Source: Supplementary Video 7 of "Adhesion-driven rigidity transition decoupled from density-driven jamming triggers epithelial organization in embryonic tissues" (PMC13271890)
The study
The authors alter cell-cell adhesion and cell density separately in the early zebrafish blastoderm, a mass of deep cells bathed in interstitial fluid under an outer enveloping layer, and examine tissue material state and organization.

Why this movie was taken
It shows a wild-type embryo given two treatments together. Opto-RhoGEF is a light-controlled tool that recruits RhoGEF to the plasma membrane, used to raise actomyosin contractility and alter contact surface tension. Mannitol, injected into the interstitial space, is used to draw in fluid and lower cell fraction. Magenta is alpha-catenin-citrine (cell membranes); green is fluorescent dextran-647 (interstitial fluid). Images are 3D projections from light-sheet microscopy. Left panel: time-lapse at 15-min intervals, printed clock 0 to 120 min, about 30% to 60% epiboly. Middle panel: rotating view of the start time point (0 min). Right panel: rotating view of the end time point (120 min). Changes within the middle and right panels are therefore changes of viewing angle, not time. Scale bars 100 µm.

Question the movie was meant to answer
How are the cells and the interstitial fluid arranged in this embryo, and does the arrangement change over the recording?

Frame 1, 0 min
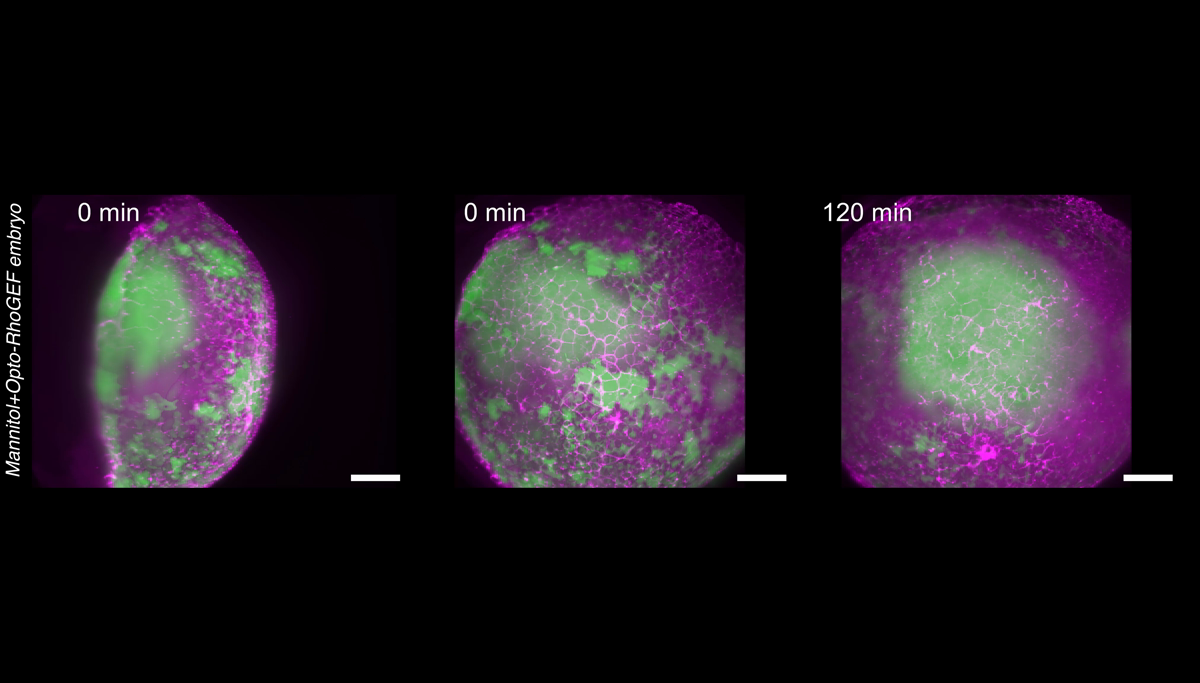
The zebrafish blastoderm is a mass of motile deep cells beneath a thin epithelium, the enveloping layer, sitting on the yolk. The deep cells adhere through cadherin-catenin contacts, and interstitial fluid fills the gaps between them. In normal embryos that fluid is spread between the deep cells throughout the tissue (PMC5450835) as it thins and spreads in epiboly. Two things set the packing: how much of the volume is cells, and how tension at cell-cell contacts compares with tension at cell-fluid surfaces. Here mannitol should draw in fluid osmotically, while Opto-RhoGEF should activate Rho and raise actomyosin contractility, testing whether cells and fluid stay mixed or separate.

At 0 min the fluid is already unevenly distributed. The time-lapse shows the embryo from the side, with the animal cap as its convex face and the vegetal edge opposite. Dextran fills one broad pool off-centre in the blastoderm plus many irregular pockets, some several cells wide, in the cap and along the lateral margin, between regions where alpha-catenin marks crowded cells. The large polygonal outlines over the fluid in the face-on view are probably enveloping-layer cells; this projection cannot show how many deep cells lie between them and the pool. The 120 min endpoint, shown alongside, has one large rounded pool bordered by cell-rich tissue with little dextran, suggesting that pockets merge or drain into it. The time-lapse must show how that happens.

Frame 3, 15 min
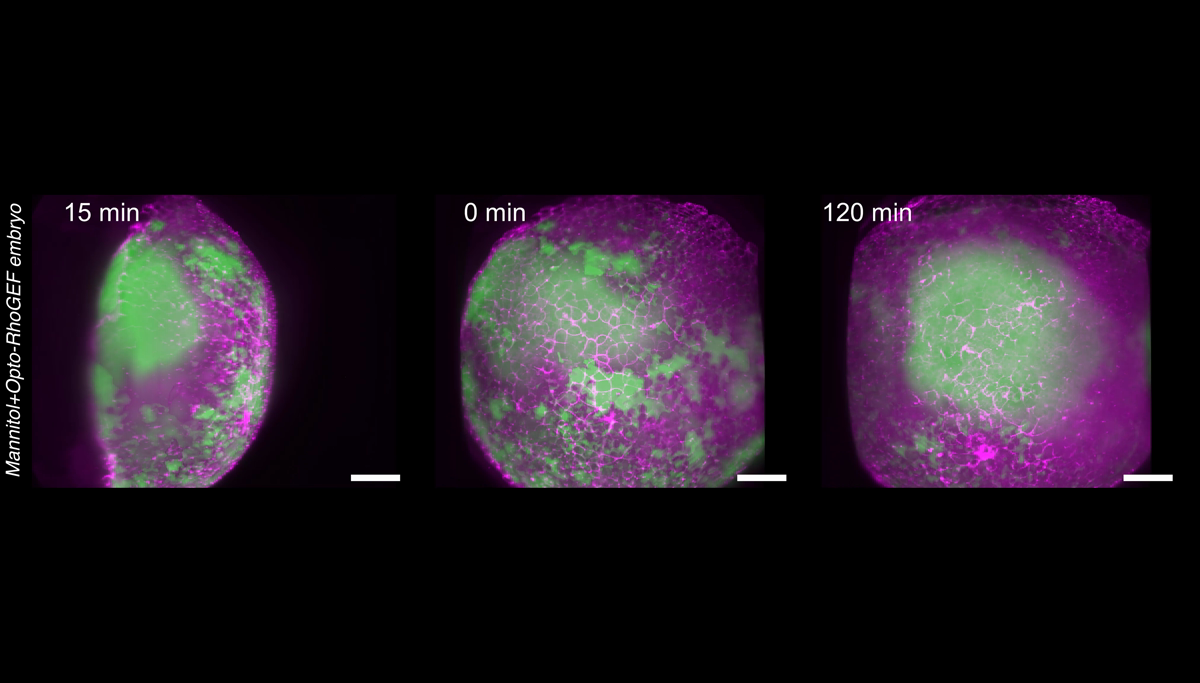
Over these first 15 minutes fluid is accumulating in the main pool, but the blastoderm as a whole has not yet separated into cells and fluid. The dextran-filled pool grows by about a fifth in projected area, with a clearer edge against the cell-rich tissue. In the animal cap, fluid still sits in many pockets between alpha-catenin-marked cells. The patch at one end of the cap looks more extensive, while the large pocket near the cap centre is slightly smaller, so the cap has not drained. Small pockets along the lateral margin have begun to fade.

Two processes could be acting together. Mannitol may still be drawing in water, which would swell pool and pockets alike, while contractile cells that favour contact with each other over contact with fluid would squeeze fluid out of narrow gaps into larger spaces. No pocket can be seen fusing with the pool here, so the route of transfer remains open, and cell movement or a small embryo rotation could explain part of the change.

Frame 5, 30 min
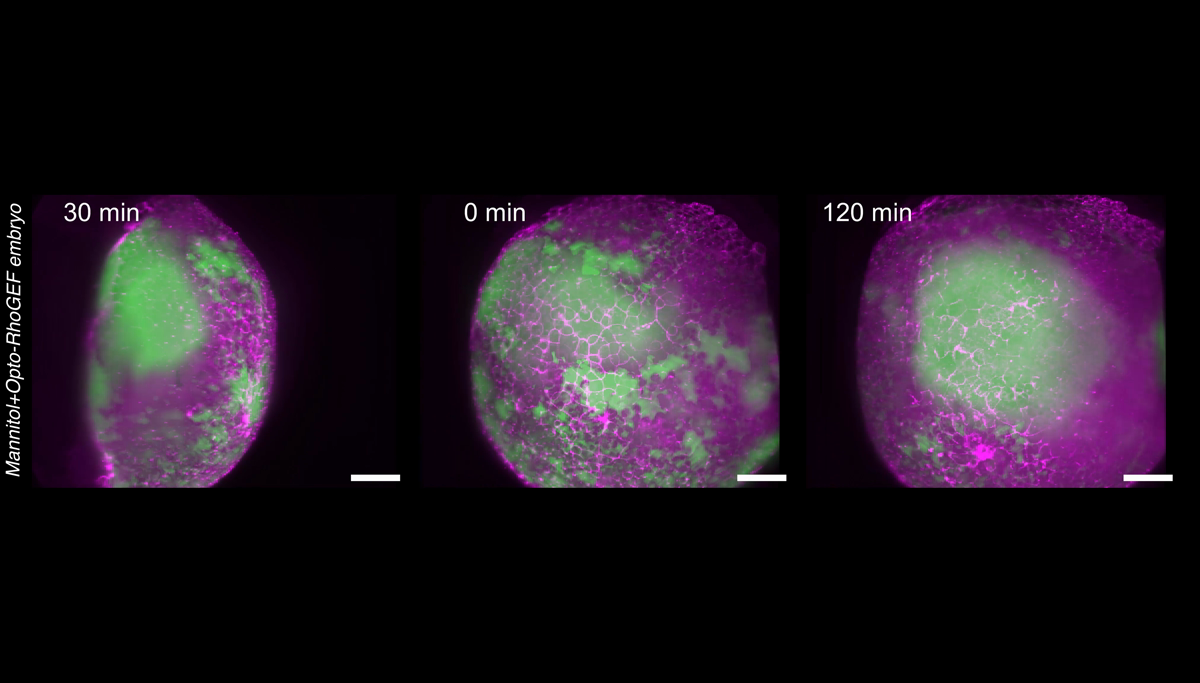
The animal cap and the lateral margin now lose fluid from their gaps while the main pool persists, so the two phases are becoming better separated. At 15 min, dextran pockets ran almost continuously through the cap. By 30 min they are reduced to a patch at one end, the large pocket near the cap centre and a group lower down, with alpha-catenin-marked cells occupying much of the stretch between; dextran in the cap covers about a third less area. The scattered pockets of the lateral margin fade even more, losing roughly half their area. The pool keeps its place and its projected area, so it does not visibly gain what the gaps lose. The wider cap patch seen at 15 min was not a lasting expansion.

Swelling by mannitol alone would not empty pockets, so this favours cells closing gaps and pushing fluid elsewhere. If Opto-RhoGEF has raised tension at cell-fluid surfaces relative to cell-cell contacts, cells would lower their surface cost by adhering to one another, and small pockets would give way to larger ones. No channel to the pool is visible, and some fluid may simply have moved deeper, where this projection shows it less clearly.

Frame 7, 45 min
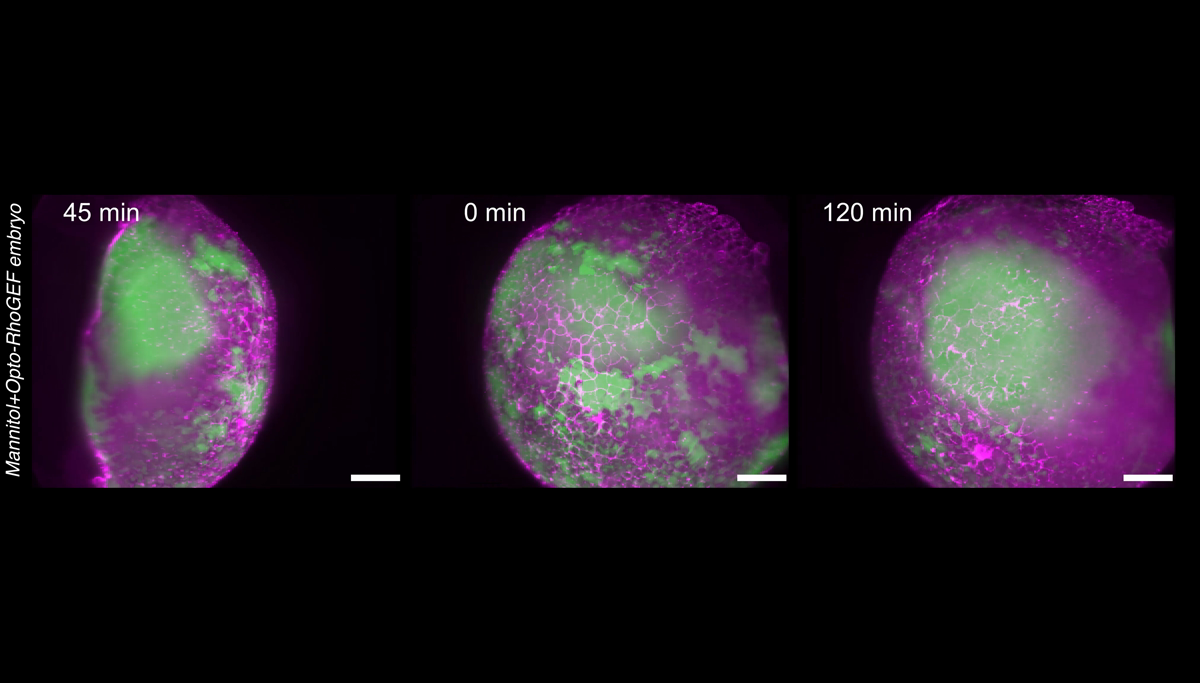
The cells and fluid stay separated over this interval, with the pool growing modestly. The main dextran pool gains about an eighth in projected area and reaches roughly 15 µm further toward the animal cap, while the cap pockets remain in much the same places, as a patch at one end, the central pocket and a scattered group lower down. Between them, the alpha-catenin network still marks closely packed cells with little fluid, so the loss of fluid seen there by 30 min has held rather than reversed. The lateral margin keeps losing its last small pockets.

This slow pace fits coarsening limited by cell movement. Once narrow gaps close, the remaining pockets are probably cut off from the pool, and their fluid can leave only if cells rearrange to open a path or if it seeps through tight contacts. Cells pulling together under raised contractility could hold such a boundary, but the pool's spread could equally come from continued osmotic water entry or from the blastoderm shifting in epiboly. No pocket visibly joins the pool, so merging remains unshown.

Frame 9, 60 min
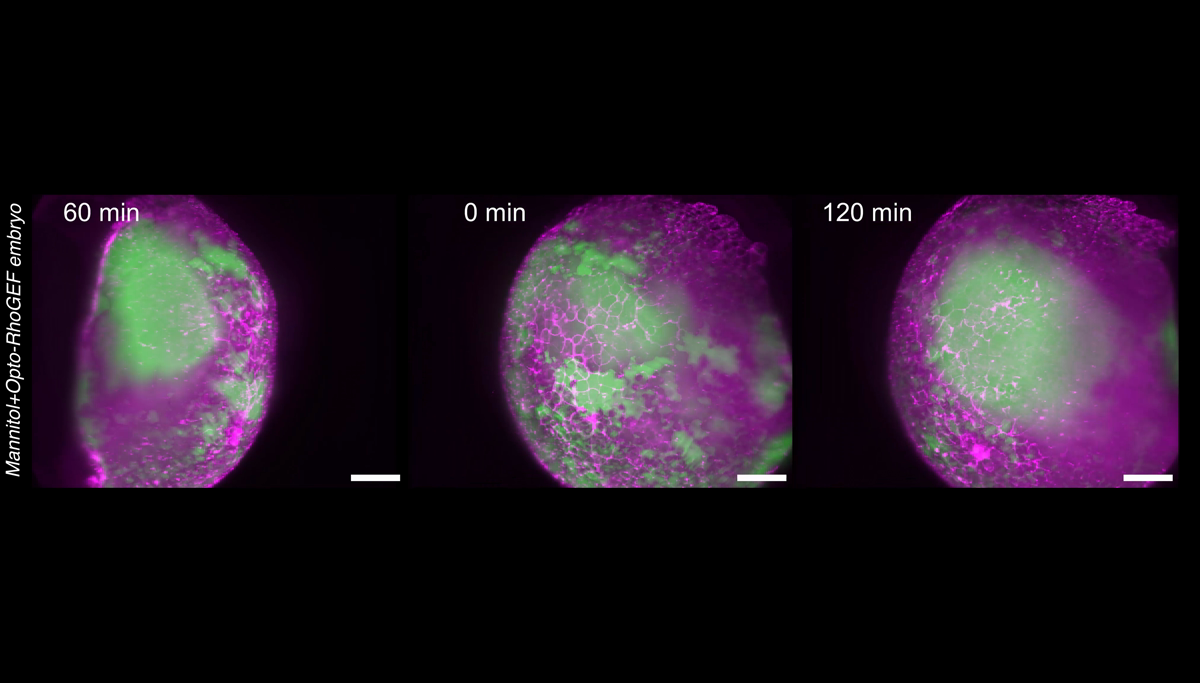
The fluid pool expands again over these 15 minutes while the larger cap pockets persist. The main dextran pool gains about 15% in projected area and spreads toward the animal cap, its outline now abutting the patch at one end of the cap. That patch has tightened into a compact pocket with a small spur, but overlap in projection would look the same as contact, so no joining is shown. The central cap pocket is temporarily larger, and a further pocket is appearing among alpha-catenin-marked cells between it and the patch. Fluid is therefore enlarging several spaces at once, which fits continued osmotic water entry as well as exchange from narrow gaps into wider ones.

The rotating start view, which shows only another angle of 0 min, clarifies the architecture: large polygonal outlines run continuously across the superficial cap pocket and the adjoining tissue, supporting the reading that the enveloping layer roofs this fluid. Beneath it, the pocket's scalloped edge suggests rounded deep cells bulging into the fluid, so fluid was already displacing whole groups of cells at the start.

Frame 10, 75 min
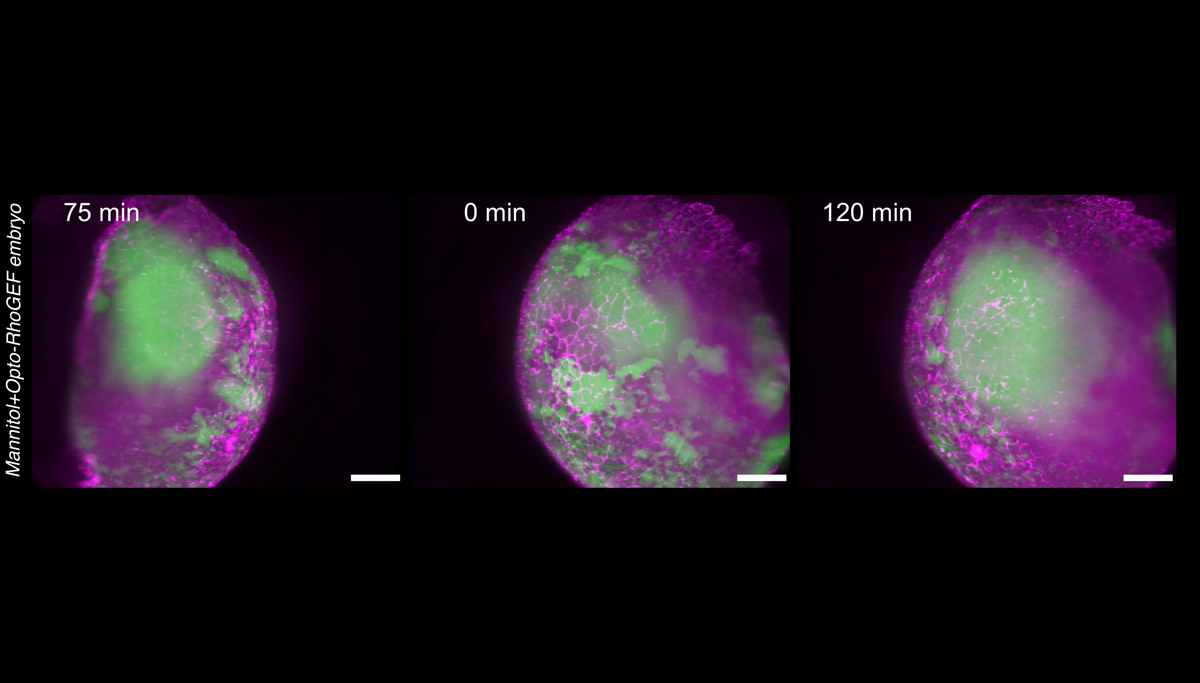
The fluid in the animal cap is now gathering into fewer, more compact bodies. The patch at one end has contracted into a tighter pocket, and the central cap pocket has lost about a quarter of its area while its outline becomes more distinct. Lower down, scattered dextran has drawn into one branched pocket, which stands out more sharply among alpha-catenin-marked cells although dextran there has not increased. The main pool no longer grows in projection: its vegetal side withdraws and fades, exposing cell-rich tissue, while its cap-facing edge holds, and its angular outline smooths into an oval.

Compacting pockets and a smoothing boundary are what tense cell-fluid surfaces would produce, because adherent, contractile cells reduce the surface they expose to fluid. Osmotic swelling could also smooth a pool, but would not readily explain the withdrawal of its vegetal side. A slight turn of the embryo could account for some of this. The rotating views add only a new angle on the same start and end states.

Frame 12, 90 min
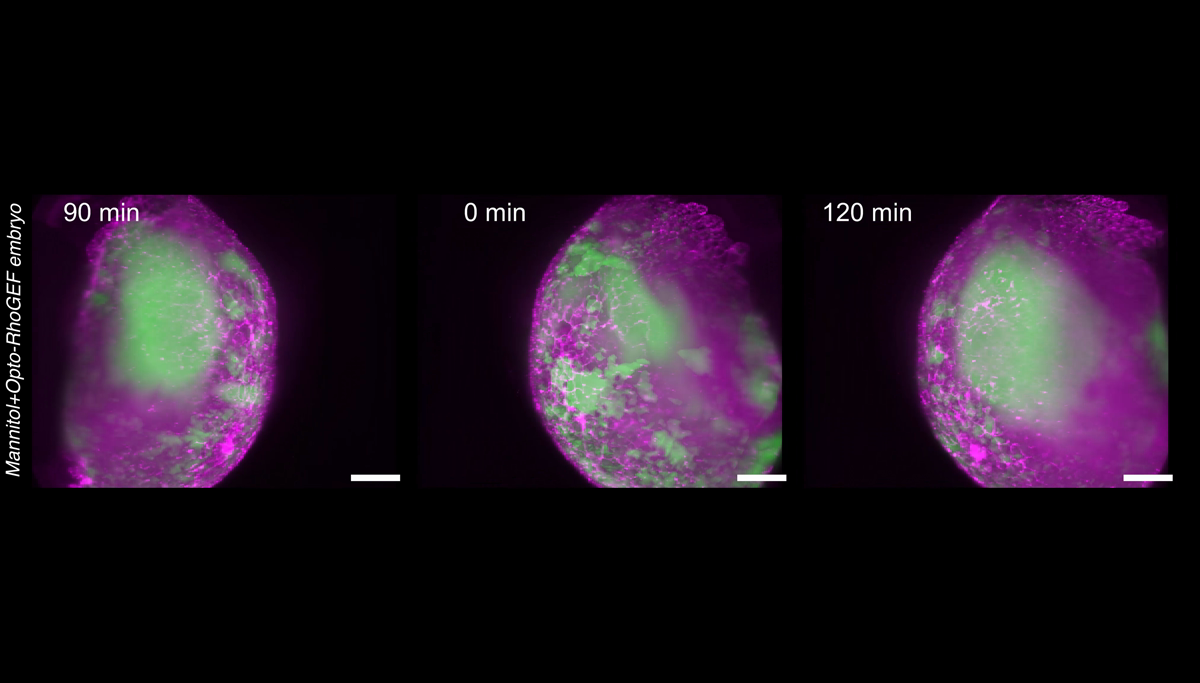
The animal cap is losing fluid from its pockets while the main pool persists as a smoother oval, so cells and fluid are sorting further. The patch at one end of the cap has lost more than a third of its area and dimmed. The central cap pocket is also smaller, drawn into a narrow band running in from the surface. Alpha-catenin-marked cells now show more clearly between these pockets and along the pool's near edge.

Pockets shrinking beside a persisting pool fits coarsening, in which contractile, adherent cells close small gaps and the displaced fluid collects where cell-fluid surface per volume is lower. The pool's projected area does not change, however, and no pocket visibly opens into it; the whole pool instead shifts along the embryo and slightly toward the cap, so fluid could be moving deeper or out of view as the embryo turns. The rotating endpoint shows small dextran pockets still lodged among cells beside the pool, which the face-on view hid: separation remains incomplete even at 120 min.

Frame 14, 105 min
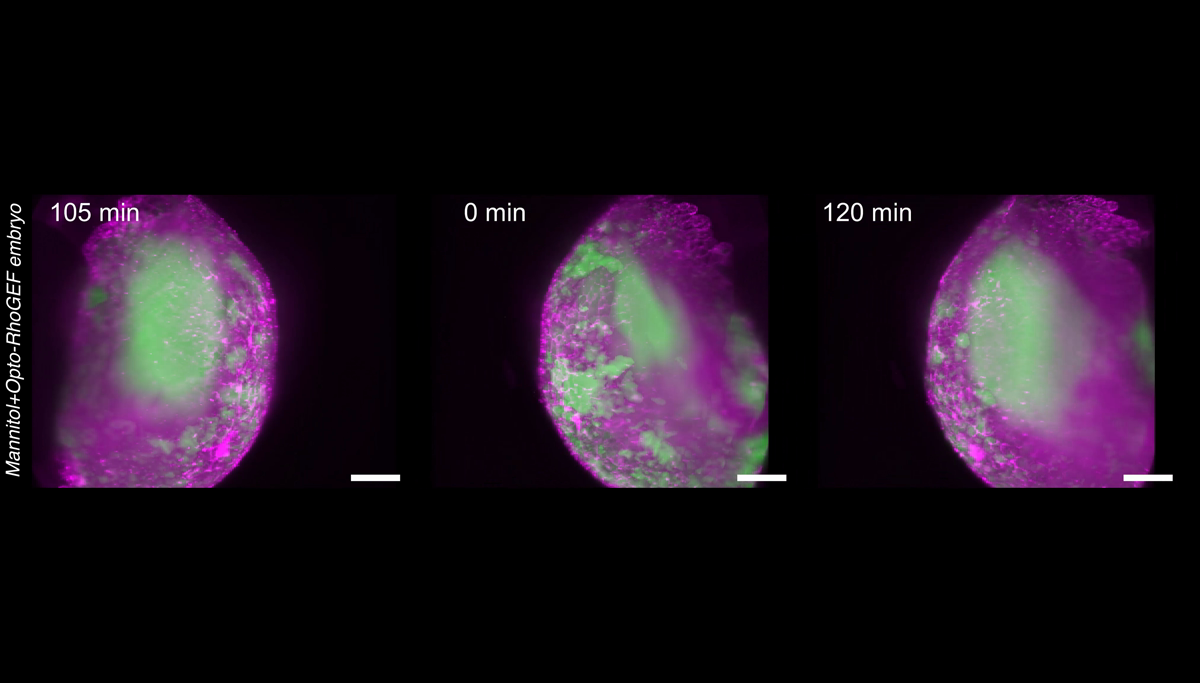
The separation of cells and fluid advances by slow loss of the remaining cap pockets. The patch at one end of the cap, the largest superficial one an hour ago, is reduced to a faint remnant, and the pocket nearest it has also shrunk. The central cap pocket still holds dextran as a narrow band, but alpha-catenin outlines crossing it make it look broken into spots. The main pool lengthens slightly and moves closer to the cap. Contractile, adherent cells are probably still closing gaps, but no pocket visibly opens into the pool.

The rotating views, now at a matching side angle, give a better test of where the fluid went. At 0 min the dextran forms irregular, branching pockets throughout the cap, above a narrow, deep pool; at 120 min a broader, smooth-edged pool lies beneath a cell-rich cap layer with only small, compact pockets. This favours net gathering of fluid into the pool, which the time-lapse alone could not establish. It also shows that deep tissue separates most of the pool from the enveloping layer. Continued osmotic water entry could still supply part of the gain, and epiboly may have shifted the tissue between the two views.

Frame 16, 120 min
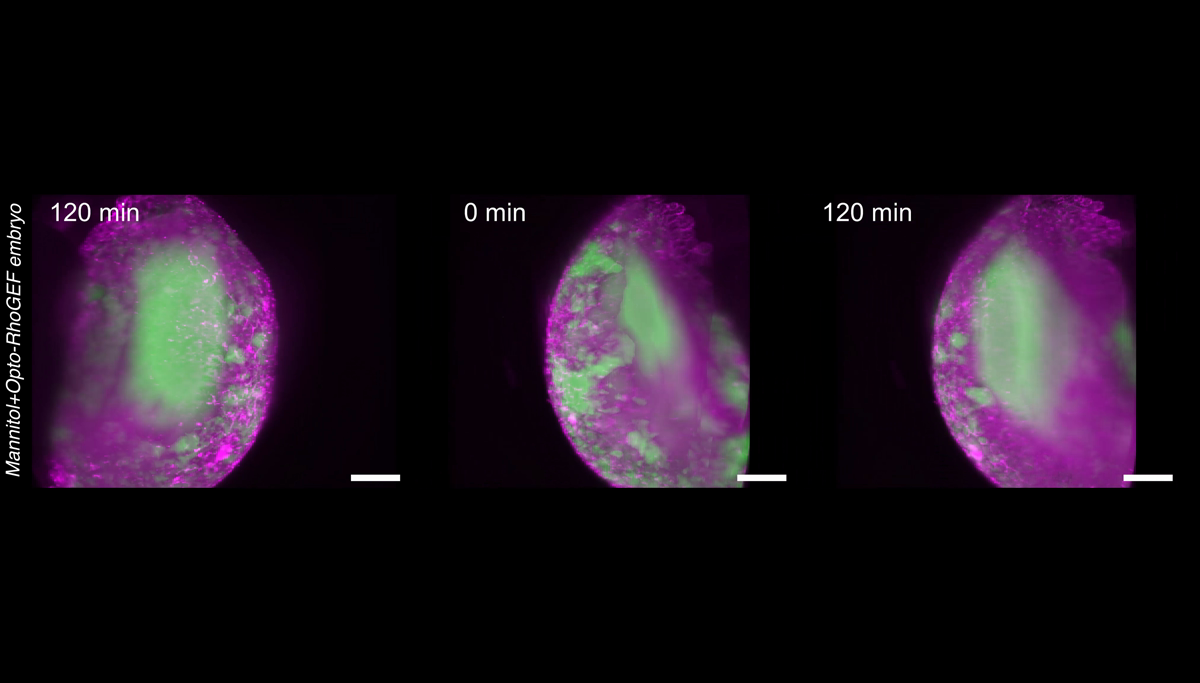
The blastoderm ends the recording with cells and fluid strongly but incompletely separated. Over this last interval the central cap pocket shrinks sharply, by about 40%, and the patch at one end of the cap has all but gone. A few compact pockets close to the pool remain distinct among alpha-catenin-marked cells. The main pool stays smooth, lengthens a little and lies closer to the cap.

The rotating side views set a narrow, deep pool with branching cap pockets at 0 min against a broad, smooth-edged pool beneath a cell-rich layer roughly 90 µm thick at 120 min, supporting net coarsening over two hours. Raised contractility probably makes cell-fluid surface costly relative to cell-cell contact, so cells pack together and fluid collects in fewer bodies, with mannitol supplying extra fluid. The remaining pockets are probably trapped by adherent neighbours. No pocket was seen fusing with the pool, and without single-treatment embryos this movie cannot assign the separation to contractility, osmotic swelling or both.

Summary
The zebrafish blastoderm is a mass of adherent deep cells sharing its volume with interstitial fluid beneath the enveloping layer. Its packing depends on cell fraction and on how costly cell-fluid surfaces are relative to cell-cell contacts. At 0 min the fluid was already uneven: dextran filled one pool and many irregular pockets in the animal cap and along the lateral margin. The pool grew by about a fifth by 15 min, and by 30 min narrow gaps in cap and margin had lost much of their fluid. From 30 to 60 min the pool grew again, while the larger cap pockets persisted and one swelled temporarily. From 75 min the pool stopped growing much in projection, smoothed and lengthened, and shifted toward the cap, whose pockets shrank steadily. Over two hours the pool's projected area rose by about 60% and that of visible cap pockets fell by about two thirds, partly because the pool came to overlap them. Raised contractility probably favours cell-cell contact and drives fluid into fewer bodies, while mannitol supplies water. A bright cell cluster slid roughly 80 µm around the cap, so turning or tissue flow complicates comparison, and no pocket was seen fusing with the pool.

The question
Cells and fluid are arranged as separate domains, and the separation coarsens over two hours without completing. Fluid is never evenly dispersed: the 0 min views show a pool plus branching pockets several cells wide. The 120 min views show one dominant smooth pool beneath a cell-rich cap layer with a few small pockets. The companion untreated wild-type embryo never forms such a pool; its small gaps lose fluid instead. The companion wild-type explant does gather scattered fluid into one lumen over two hours, so this coarsening is within the tissue's normal capacity once it is freed from the embryo, and the treated embryo resembles it. The movie answers the question clearly for the overall arrangement and its direction of change, but only partly for how fluid moves, since areas are projections and transfer was not seen. It cannot separate the effects of contractility and mannitol.

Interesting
First, the dominant pool is the one already largest at 0 min; it persists throughout, and its cap-facing edge advances about 80 µm. An early reservoir, perhaps at the injection site, may seed coarsening. I am confident of its continuity, but not of its origin; moving the injection site and tracking pool position would test it.

Second, enveloping-layer outlines over the fluid are mostly continuous polygons in the 0 min view but look broken, with bright alpha-catenin segments, at 120 min. The roofing cells might be remodelling junctions under contractility or pressure. Confidence is low, because projection and depth could break up the outlines; high-resolution imaging and junction laser ablation would help.

Third, a bright alpha-catenin cluster beside the central cap pocket can be followed through the time-lapse and stands out more strongly from 60 min, as that pocket later shrinks. It could be a contracted cell group or a wound response. I am fairly sure of the cluster, but not of its identity; lineage tracking, a myosin reporter and mock-injected embryos could distinguish these.

